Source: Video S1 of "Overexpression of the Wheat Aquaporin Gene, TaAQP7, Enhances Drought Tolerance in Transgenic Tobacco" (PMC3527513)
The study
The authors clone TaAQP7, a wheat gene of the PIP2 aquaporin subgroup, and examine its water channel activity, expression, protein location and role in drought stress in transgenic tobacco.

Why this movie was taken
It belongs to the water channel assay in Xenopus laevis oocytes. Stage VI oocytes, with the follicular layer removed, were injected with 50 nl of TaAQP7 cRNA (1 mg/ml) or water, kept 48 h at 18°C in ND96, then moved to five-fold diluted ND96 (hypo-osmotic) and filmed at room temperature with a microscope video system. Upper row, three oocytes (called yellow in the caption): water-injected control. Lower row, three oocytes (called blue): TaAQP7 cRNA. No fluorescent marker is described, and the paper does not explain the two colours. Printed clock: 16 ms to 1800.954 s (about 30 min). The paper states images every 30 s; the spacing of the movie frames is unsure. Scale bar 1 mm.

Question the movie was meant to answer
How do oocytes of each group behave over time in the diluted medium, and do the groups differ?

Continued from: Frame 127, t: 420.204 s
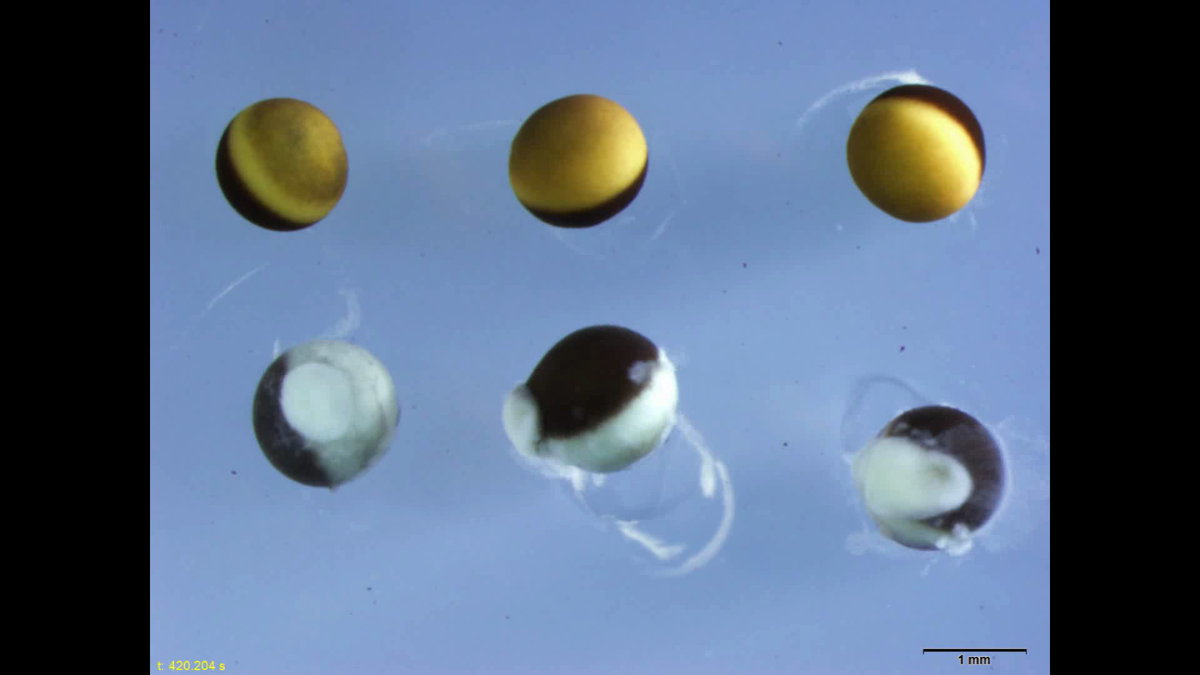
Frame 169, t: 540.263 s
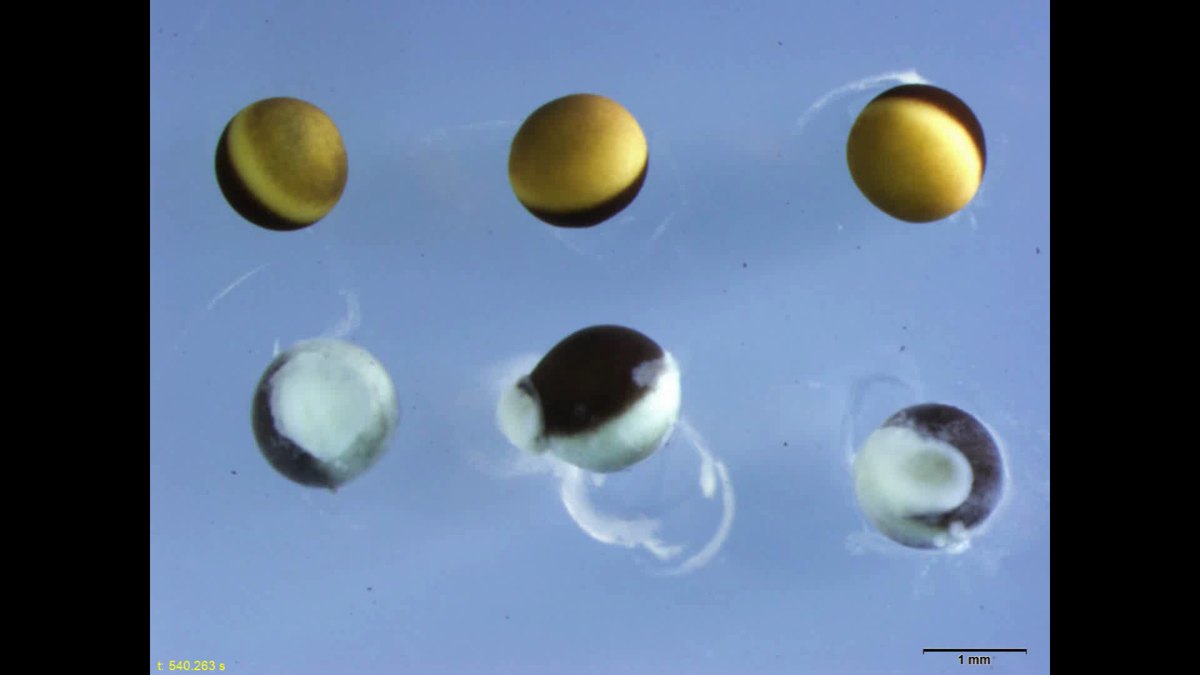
The TaAQP7 oocytes keep losing contents, but more slowly and less explosively than at first rupture. The left-hand cell's mass spreads from roughly 0.75 to just over 1 mm, and its smooth rim turns ragged, so the cohesive yolk is now probably dispersing. Its main outline hardly changes, as expected if the vitelline envelope still supports the shell of the cell.

The middle cell changes most by 480 s: its bulge juts farther out beyond a pinched base, a haze of fine material surrounds it, and the trail beneath thickens into an arc. The right-hand cell's outflow develops a widening darker centre, so the earlier idea that it was nearly spent was premature. Deeper cytoplasm may be welling up or the yolk thinning; a displaced nucleus is possible but unproven.

Rupture does not remove the driving force, so water could still enter wherever membrane remains intact. The controls stay whole after nine minutes. They are now about 2% wider than at the start, or some 5-6% in volume, so they are swelling too, only far more slowly.

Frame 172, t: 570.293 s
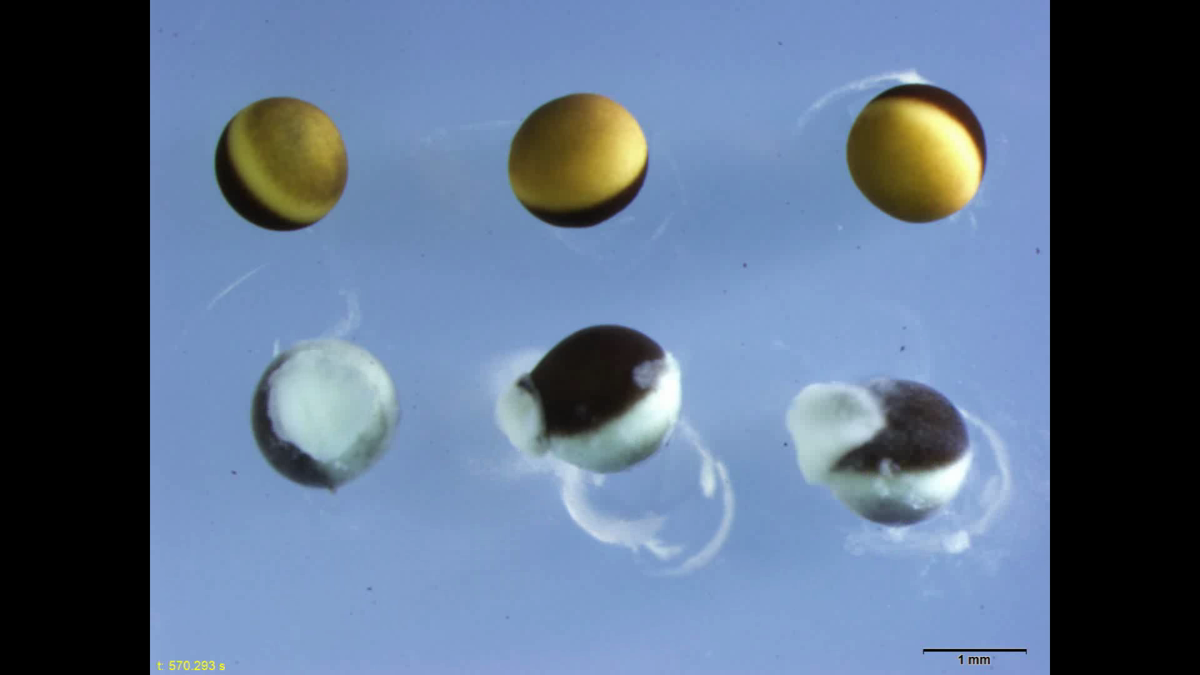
The right-hand TaAQP7 oocyte has probably been unbalanced by the yolk it is losing. Within 30 s it rolls and moves about 0.4 mm toward its middle neighbour, the side bearing the outflow. Dense yolk outside the cell would move its centre of mass that way, whereas recoil from a jet would push it the other way. Bath flow is less likely because the fine debris around the other cells stays in place. Pale lumps of yolk that had escaped at its underside stay behind on the dish, so they were no longer firmly attached to the cell. The pale arc uncovered beside it mostly follows a mark that lay there before any rupture, so it is weak evidence of shed material.

The roll shows that the outflow is a cohesive mass about 0.9 mm across, bulging from the flank, rather than a thin film over the animal half. Its darker centre is now only a faint grey patch, so shading or thin yolk looks likelier than a nucleus. The rest of the cell stays rounded.

The other two ruptured cells barely change. The controls remain intact, about 2% wider than at the start, with a 30 s step too small to resolve.

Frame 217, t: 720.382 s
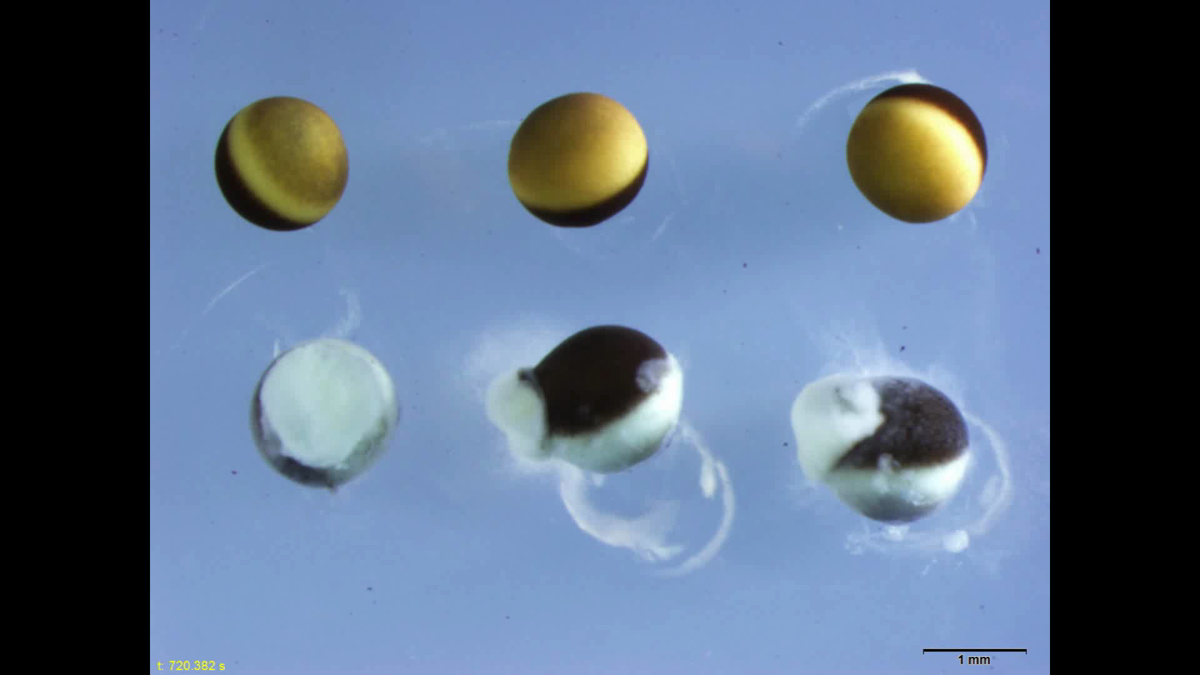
The ruptured TaAQP7 oocytes keep leaking, now mostly as a slow ooze that sheds fine material into the bath. On the left-hand cell the yolky mass creeps steadily from about 1.1 to 1.2 mm across, leaving a narrower rim of pigmented cortex exposed while the main outline holds. The middle cell's bulge extends by only about 0.1 mm, but its haze widens, so loosened cytoplasm and small granules are probably dispersing. The dense yolk stays together, perhaps because yolk platelets are poorly soluble at low ionic strength.

The right-hand cell stops rolling and keeps roughly its new position. From about 630 s a wispy plume spreads away from its outflow and upper animal edge, suggesting renewed leakage. The grey patch darkens again beside the pigment boundary, making shading alone less convincing; displaced pigmented cortex or a hollow in the yolk could explain it.

The controls stay intact while still swelling slowly: over these 150 s each widens by roughly 0.4%, which brings them to 2-3% above their starting diameter, or about 6-9% in volume.

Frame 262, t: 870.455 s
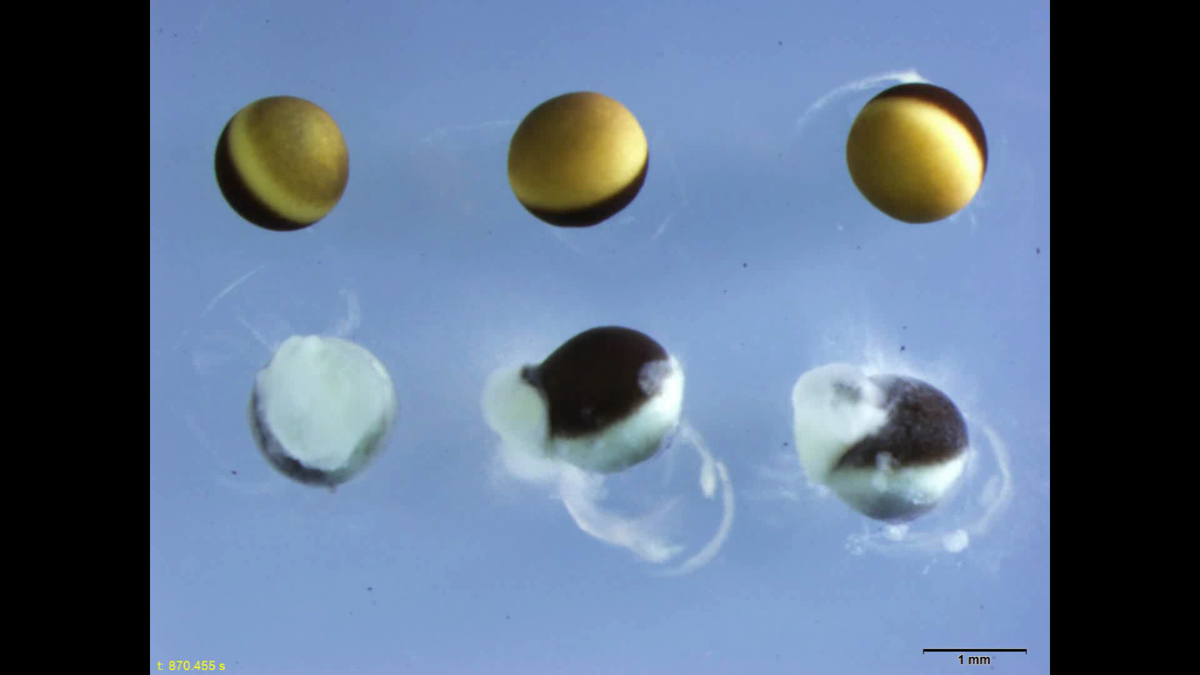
The TaAQP7 oocytes are past swelling, and their yolk is slowly loosening and spreading through the existing breaches. The left-hand cell changes most late on: by 870 s its yolky mass, which had stayed within the round outline, humps over the upper edge, and new faint strands spread into the bath. The vitelline envelope, if it had been holding the yolk there, has probably given way or been displaced.

The right-hand cell's outflow rises by about 0.1 mm, mostly after 810 s, and sheds wisps from its outer flank. Its grey patch persists but becomes ragged, as torn pigmented cortex caught in the yolk might, though this is unproven. The middle cell's bulge softens at its rim and haze thickens beneath it. Continued water entry could push material out, but hydration and dispersal of exposed yolk in dilute medium would look similar.

The controls stay intact after 14.5 minutes and keep swelling at the same slow pace. Each gains about 0.5% in diameter here and is now some 3% wider than at the start, or 8-9% in volume, as slow entry through native membrane would produce.

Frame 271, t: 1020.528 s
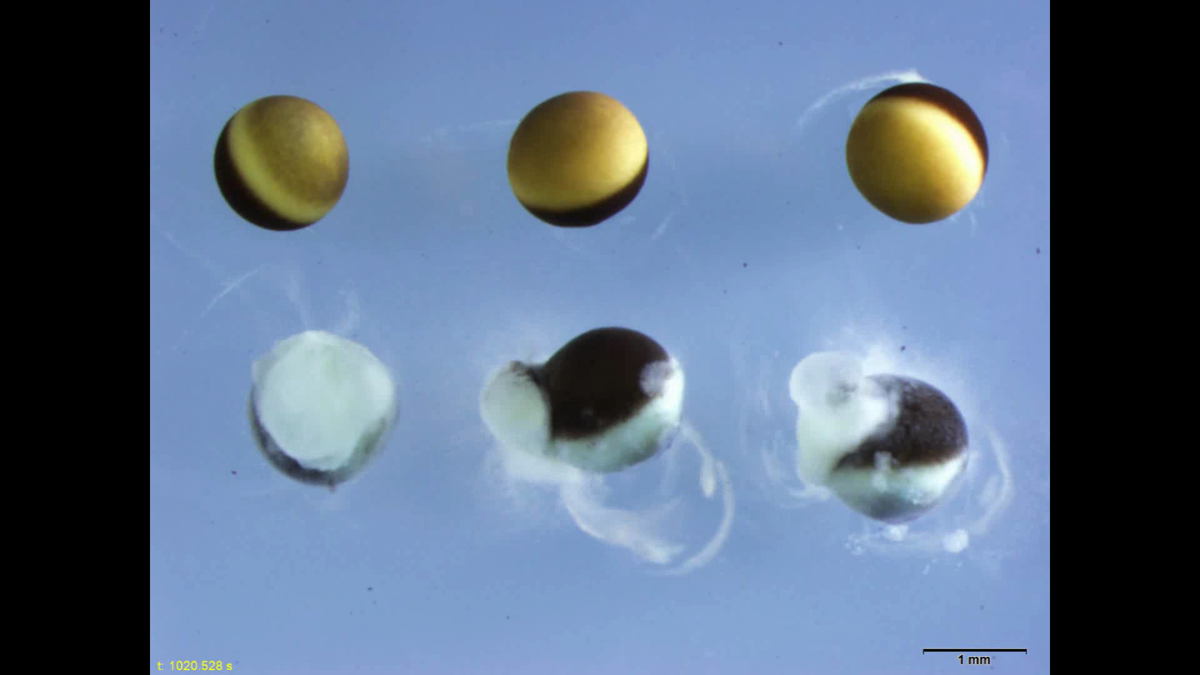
The ruptured TaAQP7 oocytes are still losing contents, and pigmented cortex now appears to be dragged out with the yolk. The recording jumps 150 s in one step, so the order and pace of these changes are unknown. On the middle cell, dark material that marked the pinched base of the bulge now smears about 0.2 mm along its upper edge. This favours torn cortex for the right-hand cell's grey patch too, though that patch is now fainter, inside a new rounded lobe about 0.7 mm wide. The lobe rises roughly 0.1 mm while the flank below indents slightly, so yolk is probably being pushed out or redistributed, with fine strands shed alongside.

The left-hand cell's narrow hump broadens into a dome, as expected if its envelope no longer confines the yolk.

After 17 minutes the controls remain intact and are about 3-3.5% wider than at the start, roughly 9-11% in volume. About 0.4-0.5% of that came in this step, so slow water entry through native membrane continues.

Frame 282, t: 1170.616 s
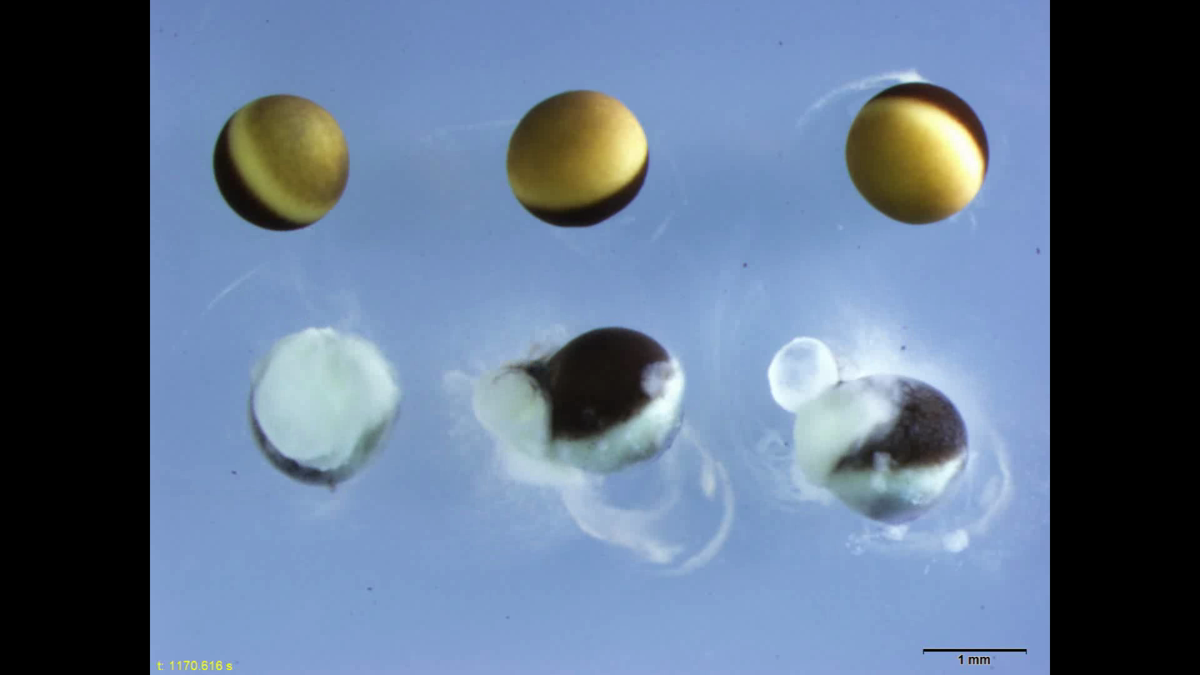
The right-hand TaAQP7 oocyte has probably expelled its nucleus, the germinal vesicle. The rounded lobe in its yolk is replaced, after another unseen 150 s, by a translucent, sharply rimmed sphere about 0.7 mm wide, resting against the breach and lying about 0.25 mm farther out. The germinal vesicle of a full-grown Xenopus oocyte lies in the animal half and is known to measure about 0.4 mm (PMC2877800); once isolated it looks clear beside yolk. This one would have swollen about five-fold in volume, plausibly because retained nuclear proteins draw water in through the envelope in dilute medium. A large membrane-bound bleb could look similar. The grey patch vanished with the lobe, so my earlier preference for torn cortex there is weakened, and a displaced nucleus again seems likelier.

The middle cell's bulge creeps outward by under 0.1 mm and sheds a new ragged plume, with pigment still smearing along its edge. The left-hand yolk dome barely expands.

The controls stay intact after 19.5 minutes and keep swelling slowly, now 3-4% wider than at the start, or about 10-12% in volume.

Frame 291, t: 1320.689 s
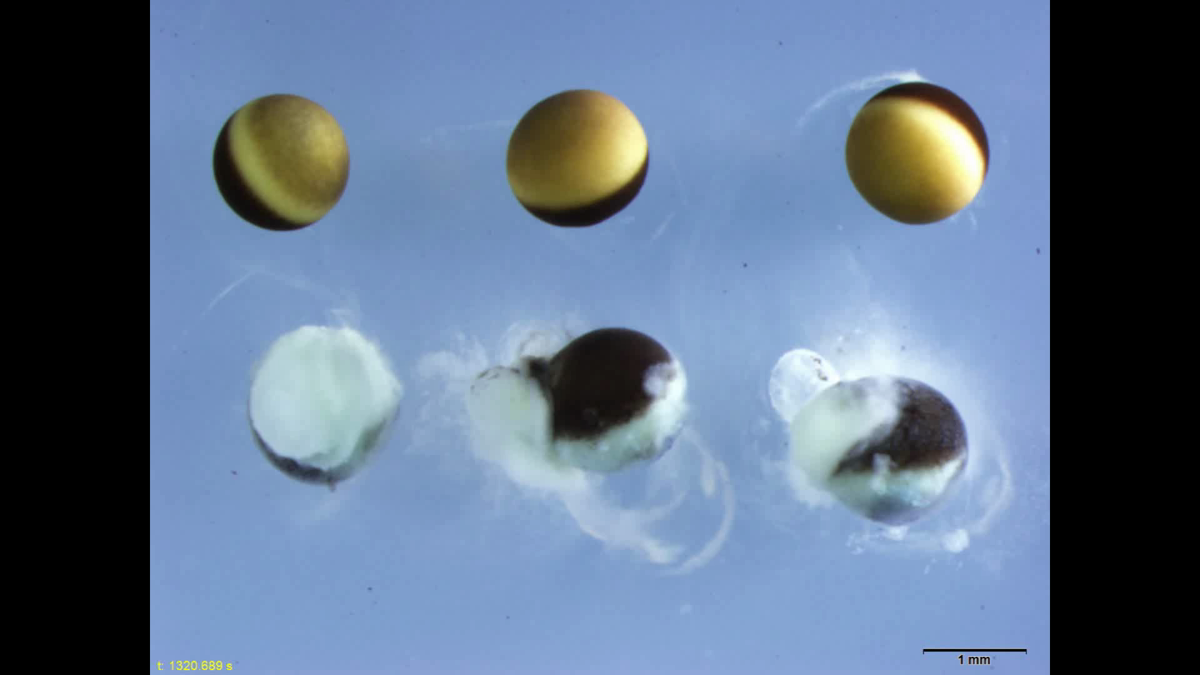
The ruptured TaAQP7 oocytes are now losing the remaining structure of what they expelled. On the right-hand cell, the sphere keeps its width of about 0.7 mm but sinks roughly 0.1 mm back toward the breach. Its crisp rim turns mottled and uneven, and dark specks appear on the side facing the cell. A swollen nucleus whose envelope is failing would look like this, but so would a collapsing membrane bleb. The specks are probably cortical pigment, which could have stuck to a nucleus or belong to a bleb's own surface, so the germinal vesicle reading is less secure than I suggested.

The middle cell releases the most new material: its plume reaches about 0.25-0.3 mm farther out, thin looped sheets rise above the breach, and pigment now dots the bulge's outer edge, as torn cortex carried along by yolk would. The left-hand dome barely changes. The recording again skips 150 s, hiding the order of these changes.

The controls remain intact after 22 minutes. Each gains about another 0.5% in diameter and is now roughly 4% wider than at the start, or 12-14% in volume.

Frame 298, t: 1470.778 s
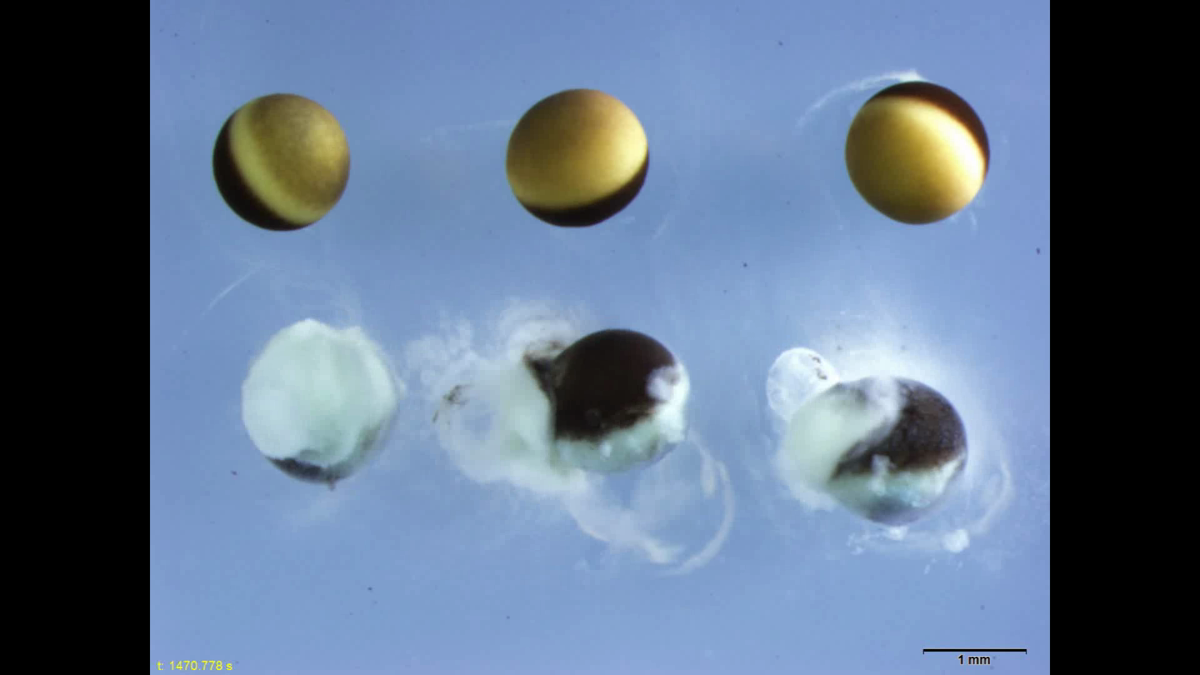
The middle TaAQP7 oocyte's expelled yolk is losing its cohesion and opening into the bath. Over another unseen 150 s, its compact bulge spreads about 0.3 mm farther out and a translucent gap appears in what was opaque yolk. The pigment flecks that dotted its rim travel outward by about 0.4 mm as a group, so they ride on the expanding material, as torn cortex would. Dilute medium entering and loosening the yolk probably produces the gap, though a burst fluid-filled pocket could look similar. Pigmented cortex at the breach also fans into the thin sheets above it, while the remaining cell body barely changes.

The left-hand yolk dome creeps over its flank by about 0.1 mm, covering more cortex. The right-hand outflow spreads similarly, but its sphere keeps its size and rim, which weakens my suggestion that its envelope was failing; its identity remains unproven.

The controls remain intact after 24.5 minutes, still swelling by about 0.3-0.6% in diameter per step and now 4-5% wider than at the start, or 13-16% in volume.

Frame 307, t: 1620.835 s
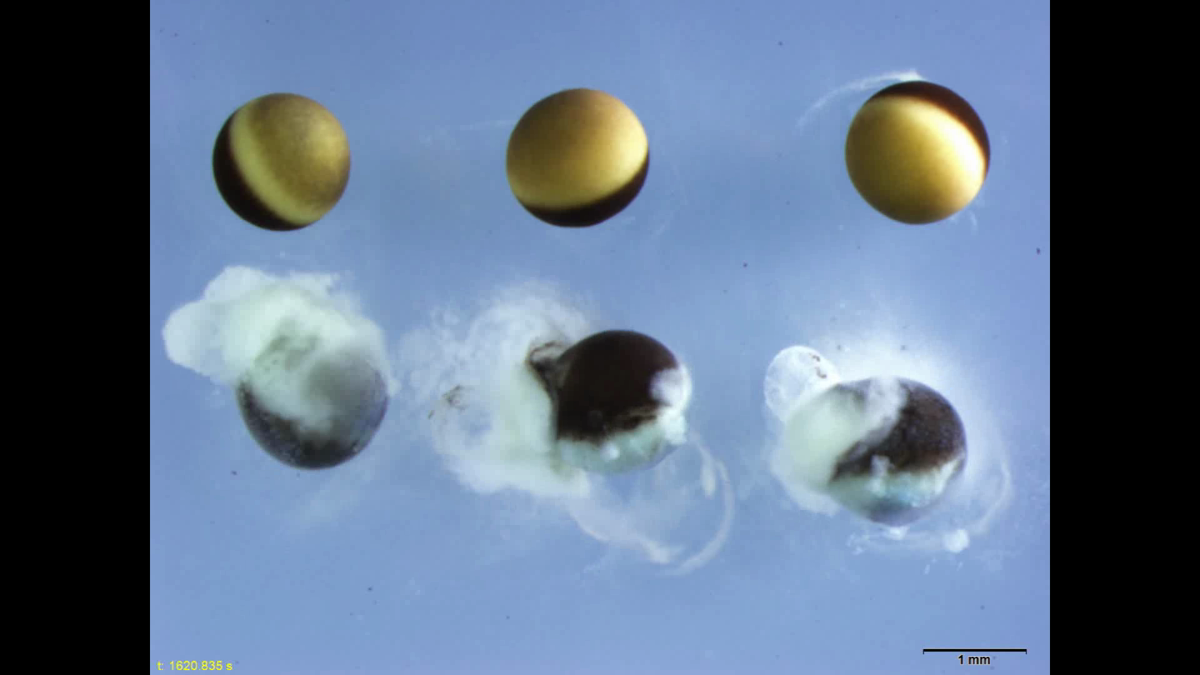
The left-hand TaAQP7 oocyte has probably toppled under its own expelled yolk. Within one unseen 150 s step, the dome that faced the camera now hangs off the flank, reaching about 0.5 mm beyond the former outline toward the control row and about 0.8 mm sideways, away from the middle cell, and a wide area of pigmented cortex is exposed again. The cell body shifts by about 0.15 mm and the small nub on its underside disappears, which favours rolling over yolk merely sliding off. Debris around its neighbours stays in place, so bath flow is unlikely. The earlier dome had therefore partly hidden the cortex rather than replaced it, and the body beneath is still round, about 1.4-1.5 mm wide. Dark patches inside the outflow are probably torn cortex, though thin yolk could look similar.

The middle cell's plume grows more diffuse, and the right-hand sphere persists, slightly elongated. The controls remain intact after 27 minutes and keep swelling, now about 5% wider than at the start, or 15-17% in volume.

